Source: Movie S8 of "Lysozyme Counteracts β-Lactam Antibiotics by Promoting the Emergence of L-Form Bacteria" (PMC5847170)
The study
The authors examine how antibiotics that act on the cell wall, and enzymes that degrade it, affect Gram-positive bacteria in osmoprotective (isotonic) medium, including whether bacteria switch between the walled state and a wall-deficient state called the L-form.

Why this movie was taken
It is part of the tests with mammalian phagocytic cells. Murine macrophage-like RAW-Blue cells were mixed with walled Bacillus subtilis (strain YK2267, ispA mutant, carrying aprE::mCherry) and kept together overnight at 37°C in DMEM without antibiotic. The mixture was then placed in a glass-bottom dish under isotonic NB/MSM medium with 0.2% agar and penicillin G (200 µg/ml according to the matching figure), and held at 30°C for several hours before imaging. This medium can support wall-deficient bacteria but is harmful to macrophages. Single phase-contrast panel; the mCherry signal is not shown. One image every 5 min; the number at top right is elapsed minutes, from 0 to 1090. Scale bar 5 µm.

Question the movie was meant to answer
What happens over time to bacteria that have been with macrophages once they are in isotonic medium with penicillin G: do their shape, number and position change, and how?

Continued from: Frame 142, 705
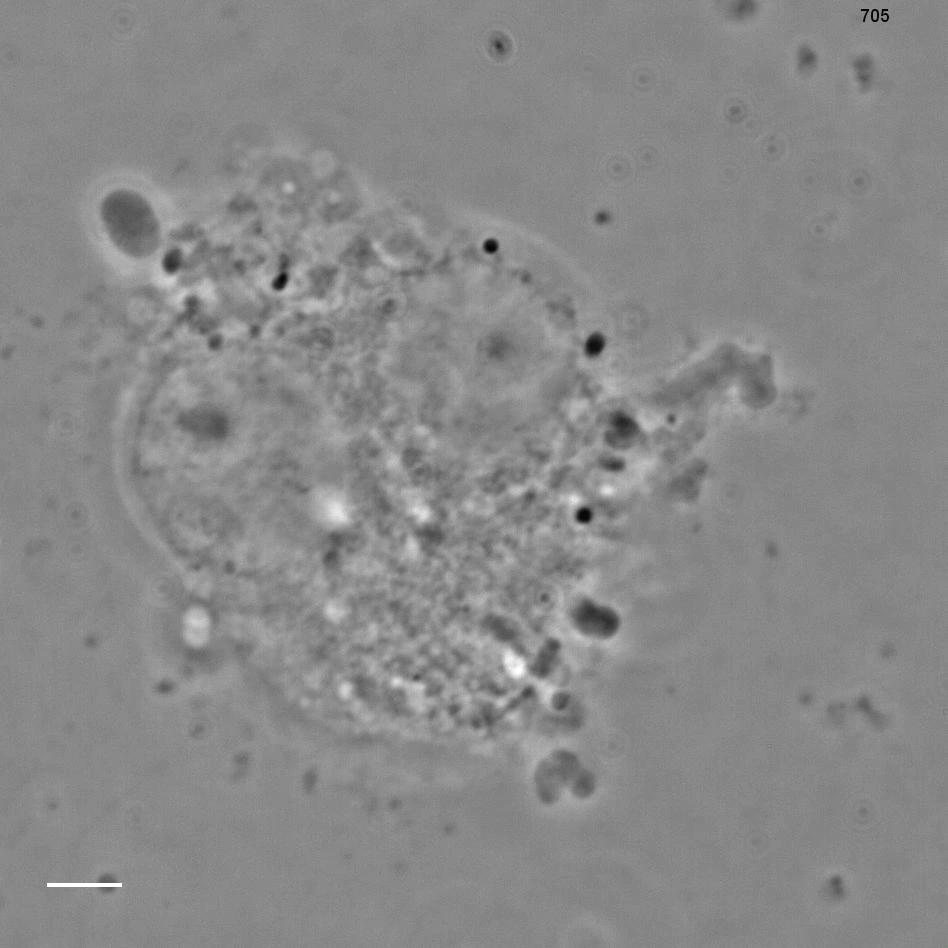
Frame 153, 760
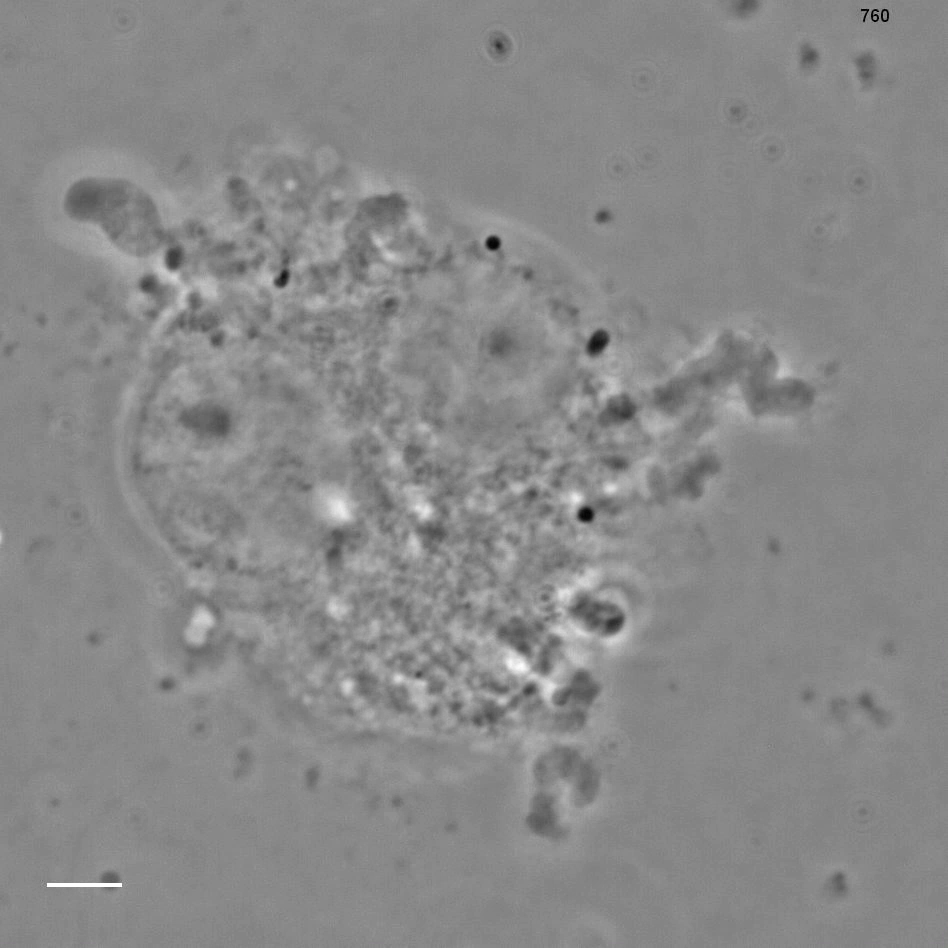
The L-forms are now proliferating all round the dead macrophage, still by irregular extrusion. Across from the rod, the smooth oval stretches to about 7 µm, bends and gains a denser outer lobe. The long L-form sends a new lobe outward, and the cluster beyond the rod lengthens from about 4 to 6 µm. A grey body of over 3 µm appears at another margin between 730 and 735 min, too fast for growth alone, so it was probably squeezed out or came into focus.

Some cells change abruptly. The margin sphere gains a neighbouring bead by 715 min, then loses most of its density between 725 and 730 min; a smaller dark body follows nearby. It probably burst or pushed its contents out. The dark body near the rod becomes segmented beside a pale, rounded vesicle, perhaps surplus membrane or partial lysis.

The rod thins and pales without elongating, while the small sphere beside it is replaced by a lobed cluster after 750 min; no link between them is resolved. One very dark margin sphere is now clearly oval, about 1.7 by 1.1 µm. Its projected area has scarcely risen, so it is probably a short rod that was standing on end and is tipping over rather than a growing cell. The other very dark spheres do not change.

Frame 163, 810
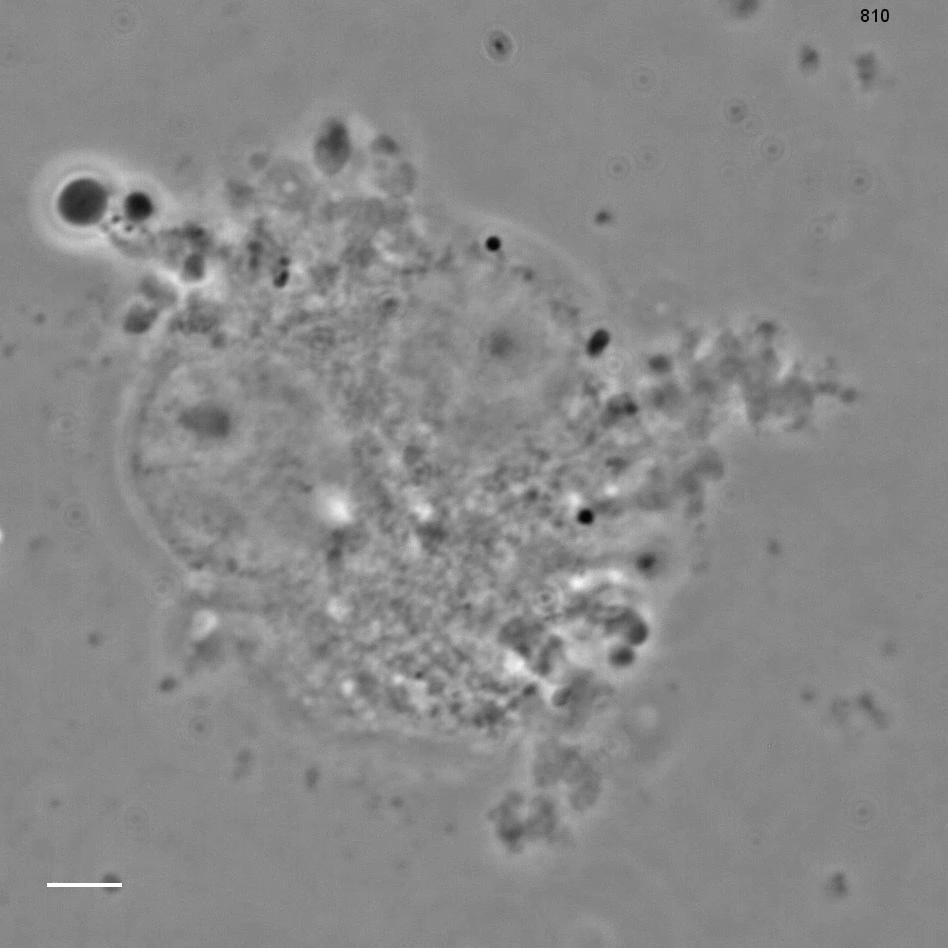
The L-forms have moved from extruding lobes to separating into rounded daughters. Opposite the rod, tiny beads appear along the inner part of the bent 7 µm cell at 765-775 min. Between 775 and 780 min it becomes a sphere nearly 3 µm wide and one of under 2 µm, with small beads and a faint strand between them. They then barely change until 810 min, so the scission was fast. A neck of wall-less membrane probably pinched into fragments and tension rounded each piece; the spheres look darker because a flattened cell becomes thicker when it rounds up. *Listeria* L-forms also make strings of small vesicles on membrane strands (PMC5123018).

A neighbouring body sends lobes outward, and a dark oval about 3 µm long appears beyond it between 795 and 800 min, too suddenly for growth, so it was probably expelled or moved into focus. The long L-form fragments into a knobbly cluster with beads at its tip, while the cluster beyond the rod gains lobes. Near the rod, the segmented body spreads outward with a separate bead.

The rod itself is still there, pale and narrow, at its original place and length. The very dark body that began to lengthen is now about 1.8 by 1.1 µm and slightly less dark, as a tipping rod would be; the other two stay spherical.

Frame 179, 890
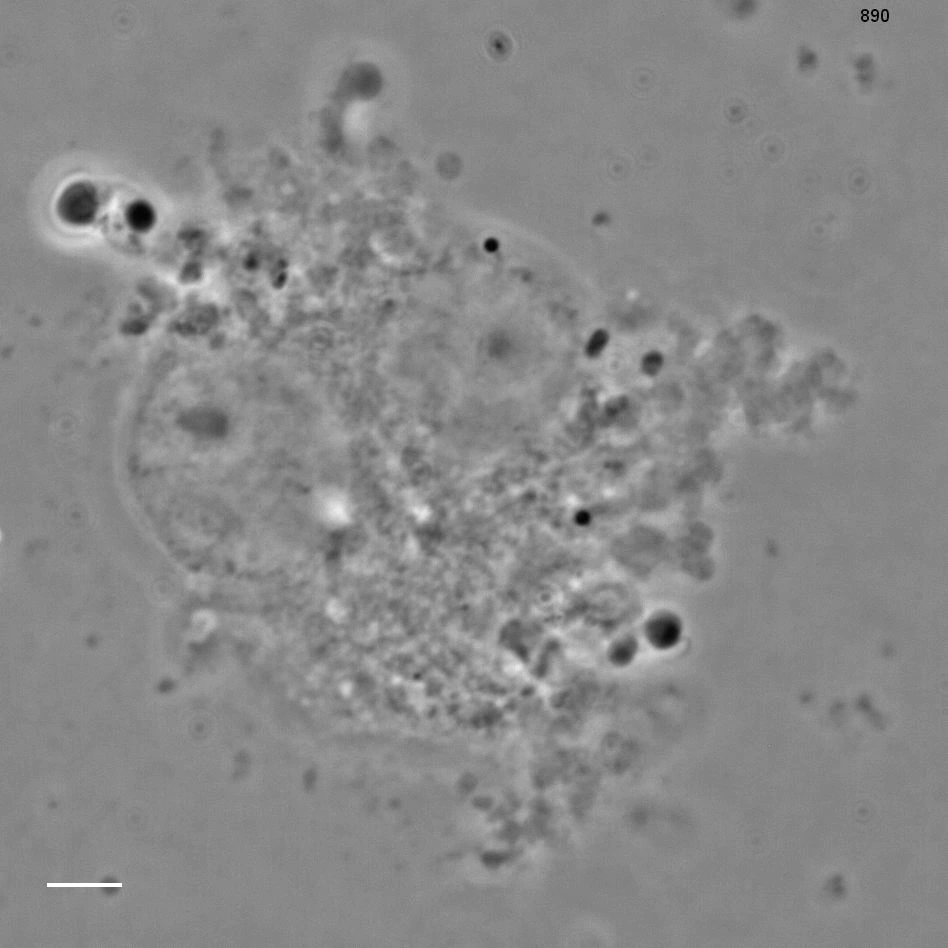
The L-forms keep growing and changing shape under penicillin, with membrane tension rounding some lobes into spheres. Near the rod, the segmented body's outer lobe enlarges to about 840 min while tapering back toward the macrophage, then shortens into a dense sphere about 2.5 µm wide by 855 min and changes little afterwards. Its projected area hardly changes as it rounds, so this is a change of shape; its tether probably thinned or broke, though scission is unresolved.

Other cells still extrude. Opposite, the dark oval lengthens outward and, between 855 and 860 min, becomes a stalk capped by a round lobe of nearly 3 µm, beside a pale, probably fluid-filled, vesicle. Between the two groups, a thin beaded strand extends by 850 min, and its beads then fill into lobes. In *Listeria* L-forms such strands carry cytoplasm between cells (PMC5123018), so inflow may add to growth here; a grey body broadens beside the strand. The long L-form's beaded tip also becomes broad lobes.

The cluster beyond the rod loosens into smaller, paler pieces, through fragmentation or partial lysis. The two separated spheres have not visibly divided again, although the smaller thickens to about 2 µm. The rod persists unchanged, the tipping dark body reaches 1.9 by 1.0 µm, and the two very dark spheres remain inert.

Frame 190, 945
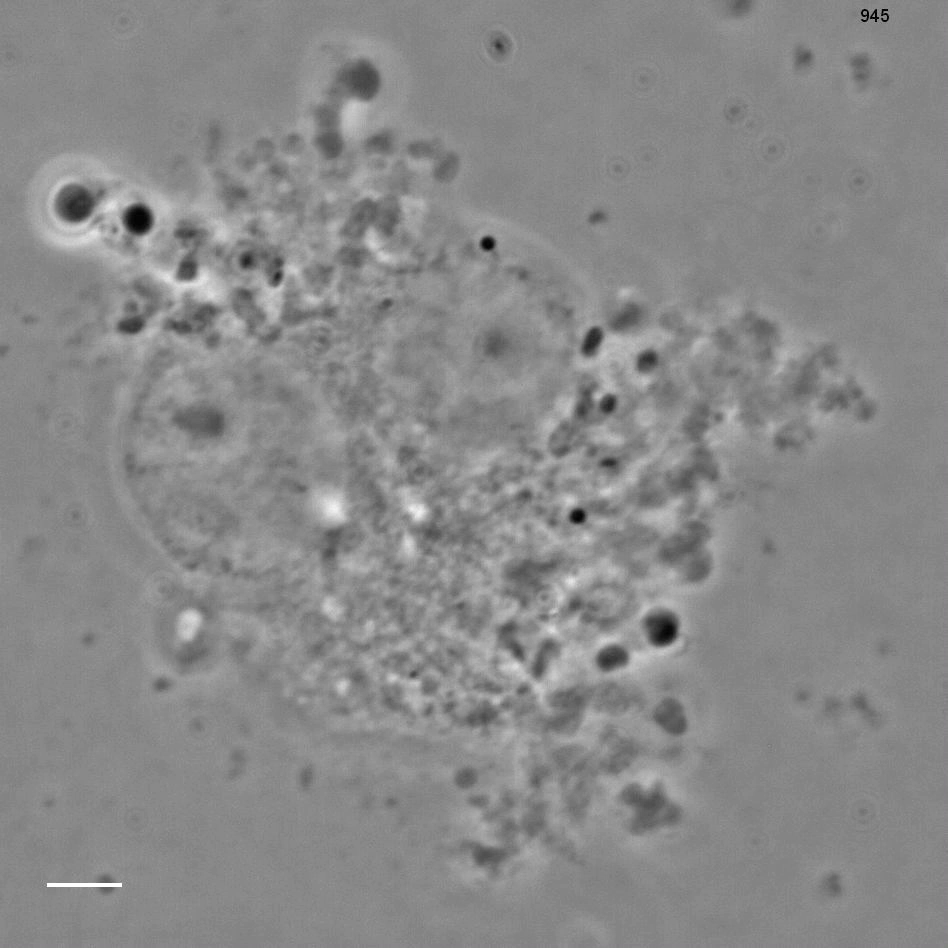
The L-forms keep spreading outward from the dead macrophage, now chiefly beyond the rod. Beside the loosened cluster there, a faint patch becomes a dense body between 900 and 910 min, then spreads to about 4 µm with several lobes by 945 min. Nearer the margin, an oval over 2 µm long becomes distinct between 925 and 935 min. Both appear too quickly for growth alone, so they probably rose into focus or were expelled from the remains; the first one's later lobing fits surplus membrane. The cluster's paleness therefore does not mean this site has stopped proliferating.

Near the stalked L-form, a margin sphere gains a neighbouring lobe, and grey bodies emerge within the granular cytoplasm, so more of the remains probably harbours growing bacteria. The long L-form's descendants loosen into smaller lobes and tip beads, through continued fragmentation or some lysis.

The dense sphere near the rod and the two separated spheres show no further division, so growth is uneven. The larger of the two has even lost about a fifth of its projected area since 845 min and looks paler, through slow leakage or movement out of focus, while the smaller keeps its size. The rod, the tipped dark body of 1.9 by 0.9 µm and the two very dark spheres do not grow.

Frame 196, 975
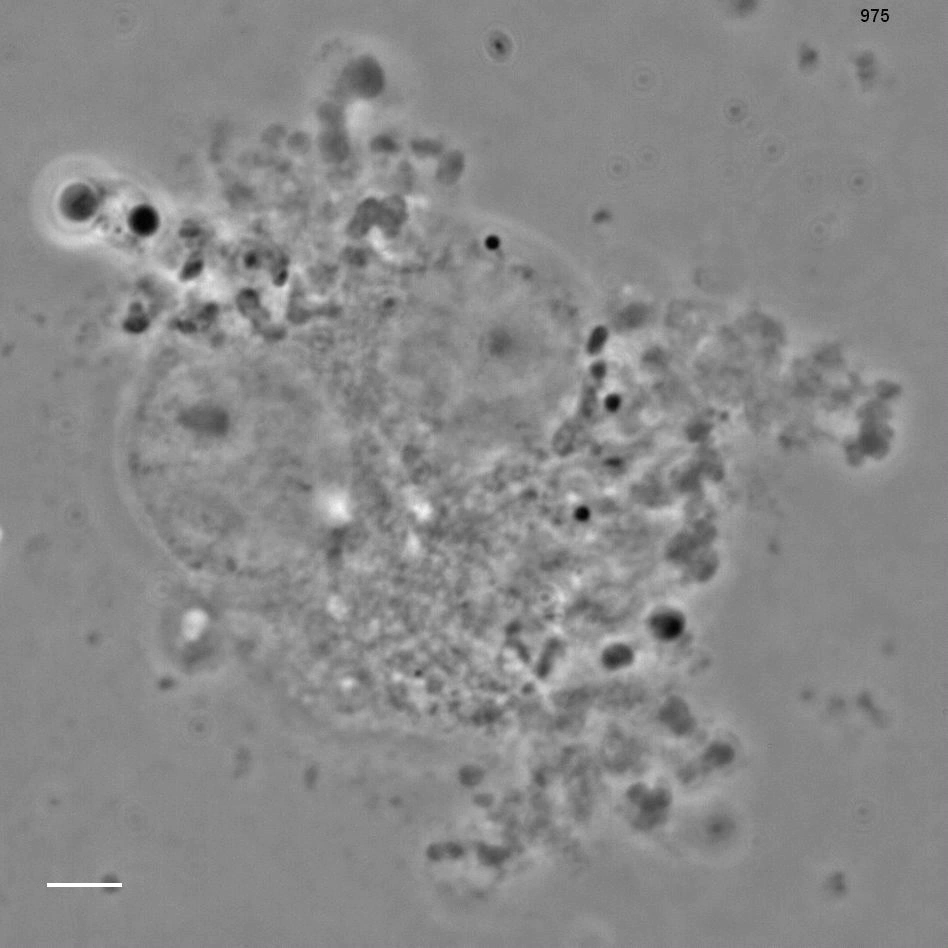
The L-forms are still proliferating at the outer edges of the colony, mainly by membrane extrusion under penicillin. At the long L-form's tip, a dense lobe emerges from the fine beads by 950-955 min, and by 975 min a lobed column about 5 µm long stands there. That fill-in is quick, so cytoplasm probably flowed into existing membrane tubes or beads, with some rise into focus.

Beyond the rod, the lobed body sends out a side arm by 960-965 min. Between 970 and 975 min the arm is lost from view and a dark body trailing a narrower tail lies about 3 µm further out. It may have snapped free or swung outward. A blurred round body nearby, probably above or below the focal plane, appears at about the same time. Another cell extends into a bead chain.

Grey bodies in the granular cytoplasm merge visually into a thicker, lobed arch, consistent with growth. At the margin, a new dark bead appears between 965 and 970 min next to the tipped dark body, at the head of a grey column rising from a neighbouring L-form, so it was probably extruded by that neighbour. Another small dark body on the long L-form's side pales, perhaps by lysis or defocus. The two separated spheres hardly change, and the two very dark spheres stay inert.

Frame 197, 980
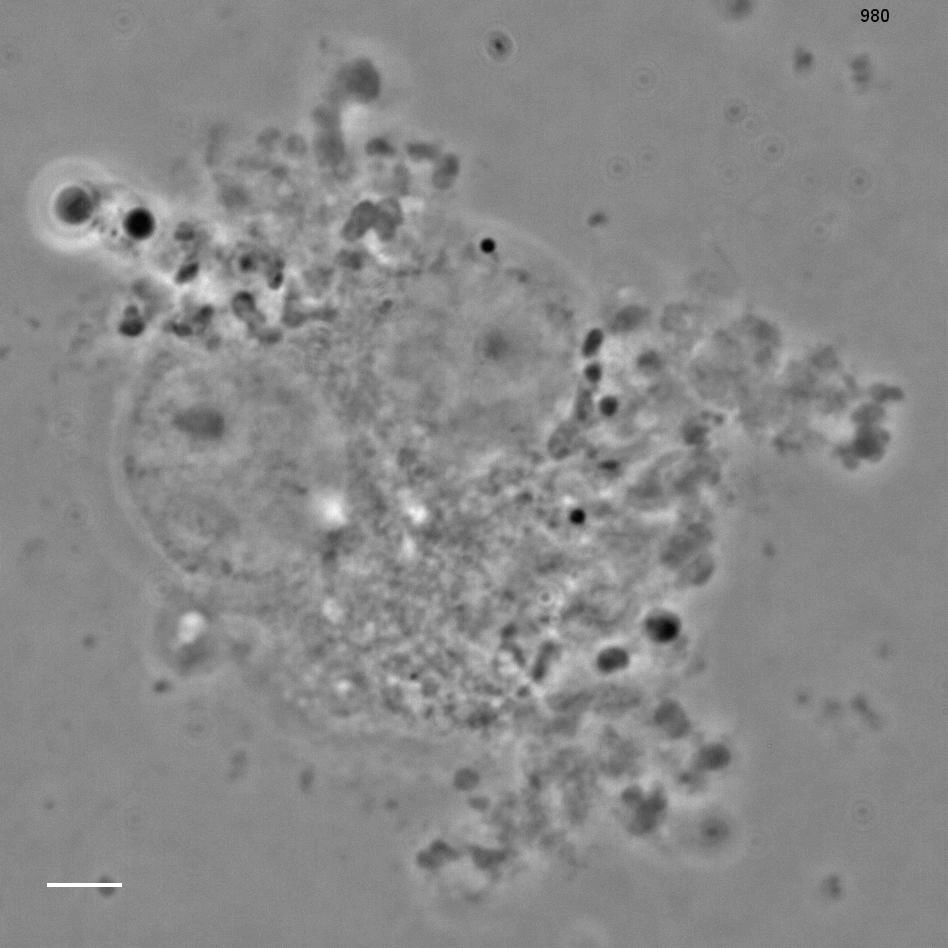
The L-forms change little in these 5 min, as expected of cells that take tens of minutes to enlarge; most of the apparent movement is the whole field drifting together. Beyond the rod, the cell that had drawn out into a bead chain now has its outer beads gathered into a broader, irregular lobe. Membrane tension may be pulling connected beads together, or cytoplasm may be flowing into them; a tilt could look similar. At the long L-form's tip, the lobed column keeps its bulk, with only a slight shift of its lobes.

Along the margin between these groups, two lobed bodies turn paler and less sharp, and a small dark sphere inside the margin becomes greyer. Partial leakage of cytoplasm is possible, but neither lobed body collapses, so a local focus shift is at least as likely. The new bead beside the tipped dark body becomes darker. The rod, still about 3 µm long, the two separated spheres and the two inert, very dark spheres remain unchanged, and the macrophage stays motionless.

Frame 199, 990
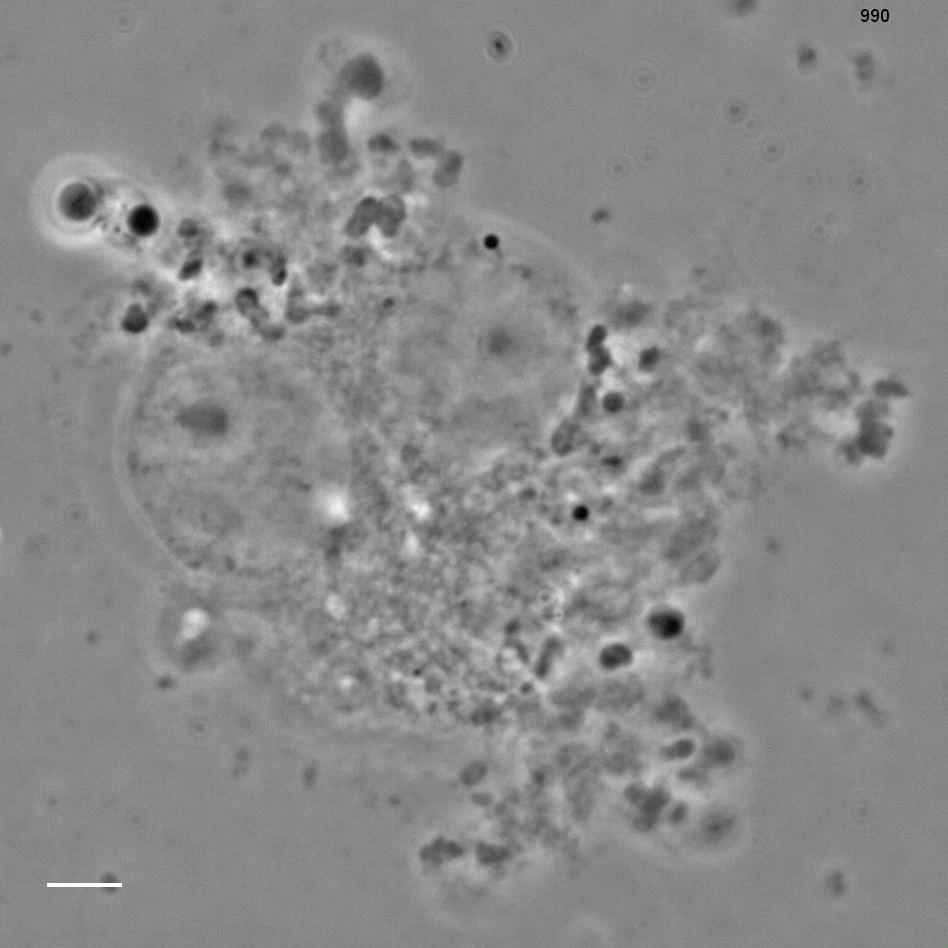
The L-forms keep rearranging in small steps, most clearly beyond the rod. There, a dense oval about 2 µm long comes into view beside an existing cell by 985 min and persists at 990 min. A smaller bead appears beside the neighbouring lobed body over the same 5 min. Growth from nothing would be too slow, so both were probably pinched off or pushed out from cells already there, or tilted into focus.

Along the margin toward the long L-form, the newly arrived dark bead makes contact with the tipped dark body: it shifts by about 0.5 µm and a dark link fills the gap by 985-990 min. The bead belongs to the column rising from a neighbouring L-form, so that cell is probably extending over or against the inert oval, rather than the oval sprouting; a bud from the oval cannot be excluded. Nearby, one body sharpens while the two lobed bodies and the greying sphere stay pale. A uniform focus shift therefore does not explain the paling, but slow leakage remains unproven.

The rod, the dense sphere near it, the two separated spheres, the two very dark spheres and the macrophage are unchanged.

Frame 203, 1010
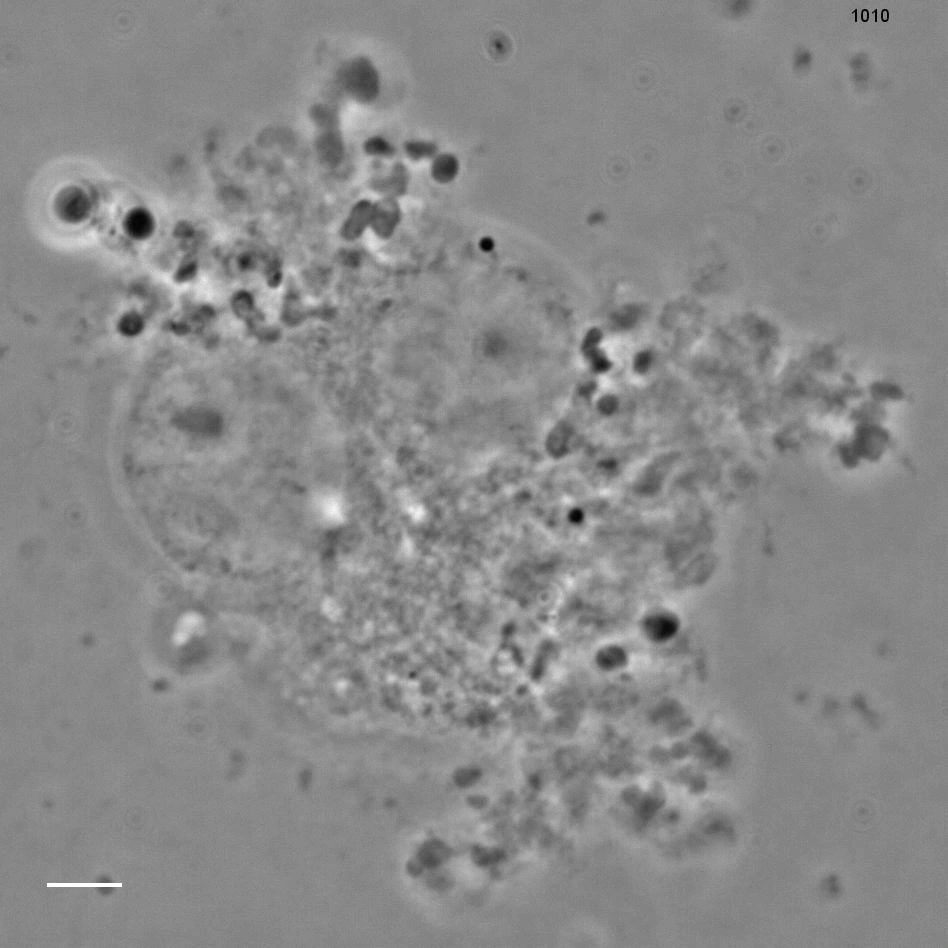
The L-forms are still remodelling under penicillin, and the clearest event is a cell snapping from oblong to compact. Near the stalked L-form, an oblong body about 2.5 µm long keeps its form until 1005 min, then is a dense, rounded body of under 2 µm at 1010 min. With no wall to hold a shape, it probably shortened under membrane tension once a tether or neighbour let go. Two adjacent bodies also darken, so a local tilt into focus may contribute.

At the margin toward the long L-form, the mass in contact with the tipped oval becomes a dense, irregular lobe by 995 min, and the column that led to it is broken, leaving a separate bead, which suggests scission. L-form material is therefore accumulating around the oval. Beyond the rod, the gathered end of the bead chain swells into rounder lobes from about 995 min, whereas the oval seen at 985-990 min is no longer distinct by 1010 min; it may have merged, leaked or left focus. The blurred round body nearby spreads into an irregular shape.

The rod, the two separated spheres, the dense sphere and the two very dark spheres remain unchanged.

